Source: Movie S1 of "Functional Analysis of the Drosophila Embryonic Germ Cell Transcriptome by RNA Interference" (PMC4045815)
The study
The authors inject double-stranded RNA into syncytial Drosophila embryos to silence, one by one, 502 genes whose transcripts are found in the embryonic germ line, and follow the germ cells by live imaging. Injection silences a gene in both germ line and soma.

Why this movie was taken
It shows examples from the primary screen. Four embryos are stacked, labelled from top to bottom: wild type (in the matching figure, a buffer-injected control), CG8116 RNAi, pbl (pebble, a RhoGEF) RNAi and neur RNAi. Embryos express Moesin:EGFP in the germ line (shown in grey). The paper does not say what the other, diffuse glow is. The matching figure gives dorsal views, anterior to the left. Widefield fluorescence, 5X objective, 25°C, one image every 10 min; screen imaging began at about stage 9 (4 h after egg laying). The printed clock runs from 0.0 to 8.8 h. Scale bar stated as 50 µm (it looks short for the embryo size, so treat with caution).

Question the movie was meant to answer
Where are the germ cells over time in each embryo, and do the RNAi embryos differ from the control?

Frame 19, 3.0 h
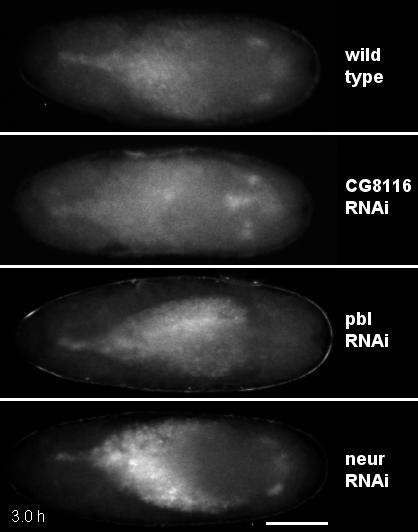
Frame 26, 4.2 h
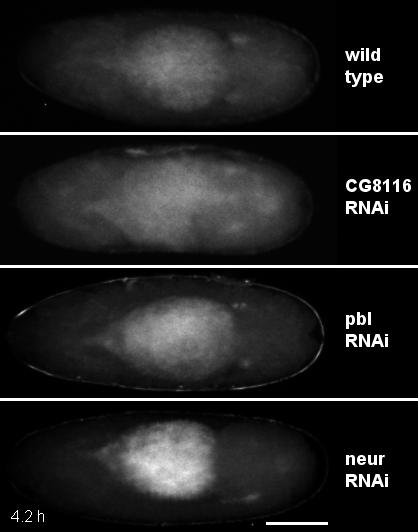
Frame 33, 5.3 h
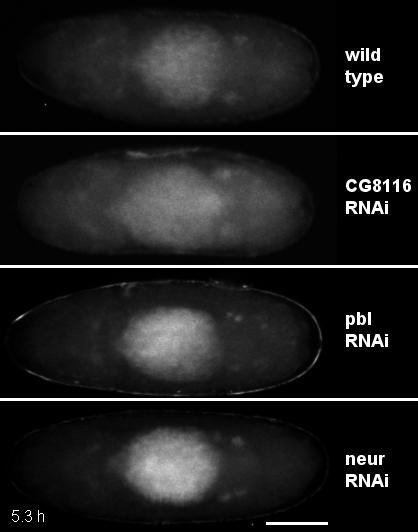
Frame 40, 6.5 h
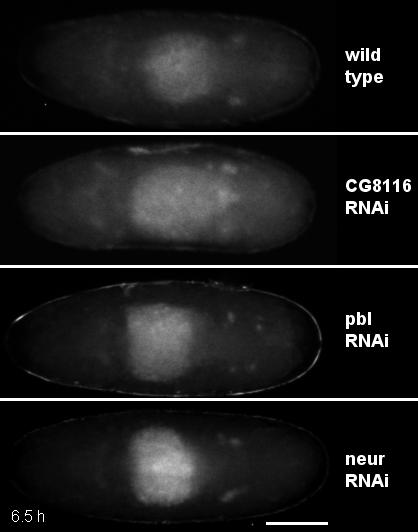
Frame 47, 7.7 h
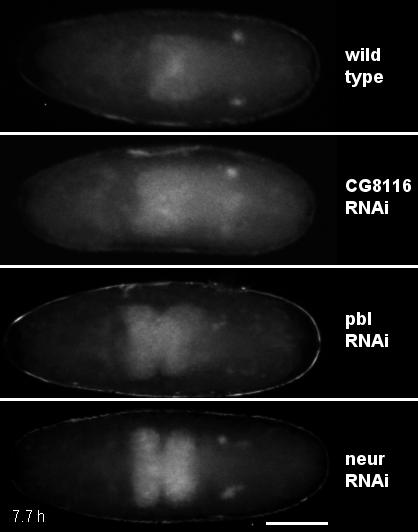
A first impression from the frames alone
The order of developmental milestones changes between embryos, so one staging offset cannot explain the gut timing. Seen: the retracting front is squared off behind the yolk in pbl by about 3.0 h and in wild type by about 3.5 h, but stays oblique in neur until about 3.7 h and squares off near 4.0 h. Later, neur shows a groove first (7.3 h), then pbl (7.5 to 7.7 h), with wild-type lobing last (about 8.3 h). Inference: neur goes from latest at retraction to earliest at constriction, which argues for a changed interval between events, such as late retraction or early gut constriction in neur, rather than simple age difference. Viewing depth and tilt could bias both landmarks.

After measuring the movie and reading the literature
Neur embryo retracts late, yet pinches gut early
In this movie the single neur-silenced fly embryo finishes pulling its tail tissue back up to half an hour after the single control, yet its gut pinches about 50 minutes to an hour earlier, so a simple age difference does not fit this pair, but with one embryo per treatment nothing can be blamed on the gene.

The needed test, many embryos per condition, cannot be run: this movie holds one embryo per treatment. What follows describes one neur embryo against one control.

Late in germ-band retraction the yolk's rear edge flattens; hours later grooves divide the gut. The first reader saw neur last at the first event and first at the second. For this pair the reversal is in the pixels. The yolk front becomes level at frame 22 (3.5 h) in wild type and 25 (4.0 h) in neur, and its midline lags 3 frames by a second method. The germ cells, a separate landmark, are rearmost at frame 18 in both but return past 0.77 of egg length at frames 21.5-22.5 in wild type and about 25 in neur. Later the order flips: the anterior yolk edge squares at frame 39 in neur and 42 in wild type, and the groove reaches 4-6 pixels at frame 46 in neur and 52 in wild type. Matching neur to the control's contrast moves its groove to 47, leaving 5-6 frames. Drift is 0-1 pixel in both embryos.

Several measurements go the other way. Flattening of the arc differs by only one frame, and the half-return of the germ cells by about 1.4 frames, so the retraction lag is between 10 and 30 minutes. neur and pbl groove within one frame, and pbl has a repeated frame and a drift, so the three-way ranking is not secure. CG8116, left out by the reader, also seems to have a short interval, although it is tilted and poorly scored. A short interval is thus not clearly special to neur.

My best account, inferred, is a small age difference plus a transient late-retraction lag in this embryo: neur germ cells run ahead, then behind, then its gut is ahead. The published figure gives the embryos different zeros by eye. About 0.6-0.8 h of the gut lead remains unexplained; a slow control, viewing angle or a neur effect could supply it.

In the passages read and figures opened, the paper reports only germ-cell and gonad defects. The nearest paper I opened shows oxygen reordering head and gut landmarks, and another gives gut shape a 12% timing error. I found no report on neur and this interval. Cause and mechanism are untested; this merits a re-measurement in archived movies, not a claim.

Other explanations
The rivals overlap and can hold together.

(a) One constant age offset. For: figure zeros differ by embryo. Against: the sign reverses between retraction (front and germ cells) and gut, in this one pair. About 15%.

(b) Roll and focal depth. For: neur yolk is brighter and its front an arc; arc flattening shrinks the lag to 1 frame; pbl is tilted; CG8116, clearly tilted, also gives a short interval. Against: clusters on both sides show the late return; contrast matching moves the neur groove by only one frame. Roll itself was not measured. About 25% that it explains the whole reversal.

(c) The control is the unusual one at the gut stage. For: wt is last at both gut landmarks; low oxygen slows gut formation most (PMC4670008) and embryos lay under oil. Against: pbl has an equally long interval; oxygen was not measured. About 30% as a contributor.

(d) A real neur RNAi effect. For: neur acts in the Notch pathway (established knowledge) and was silenced in soma too. Against: one embryo; no report found; embryos with obvious patterning defects were ignored. About 12%.

(e) Clock, splice or drift. One repeated frame and a shift, both in pbl only; too small for wt-neur.

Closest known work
NEAREST: PMC4670008 (passages opened). Same: relative timing and order of fly embryo landmarks, including a gut one, can change. Differs: driven by oxygen; the inverted pair is head lobes versus heart-shaped midgut; retraction and gut shift in the same direction, unlike neur here. What is left as new is only a retraction-versus-groove reversal in one neur RNAi embryo.

PMC3998915 (passages opened). Same: time-lapse of retraction and gut milestones; order constant across non-stressful temperatures; table error 12% for heart-shaped midgut, 6% for amnioserosa exposed, pooled over species and temperatures. Differs: no RNAi, no grooves.

PMC3140500 (passages opened). Same: injected-dsRNA time-lapse screen, found pbl. Differs: dorsal closure.

PMC11977022 (passages opened). First gut constriction at stage 15, three at stage 16. Differs: wg and calcium, no neur.

PMC6945037 (abstract only, not opened): hindsight and EGFR. Classic neurogenic-gene endoderm papers are recalled from memory, unread, a lead only.

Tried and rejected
Brightest-spot tracking jumped onto the yolk; replaced by hand-picked local maxima, which is partly subjective. Automatic groove depth failed in CG8116 (midline germ cells, haze), read by eye. wt groove at the 0.65 threshold is noisy. My first report inferred a small neur shift near frames 24-28 from a brightness threshold; direct outline matching shows 0-1 px, so that was wrong, while pbl does shift 8-11 px. Blur-only contrast test gave no delay; fuller degradation gave one frame, so the groove gap was narrowed to 5-6 frames. 8 literature searches found no neur timing report. Movie S2 unusable.

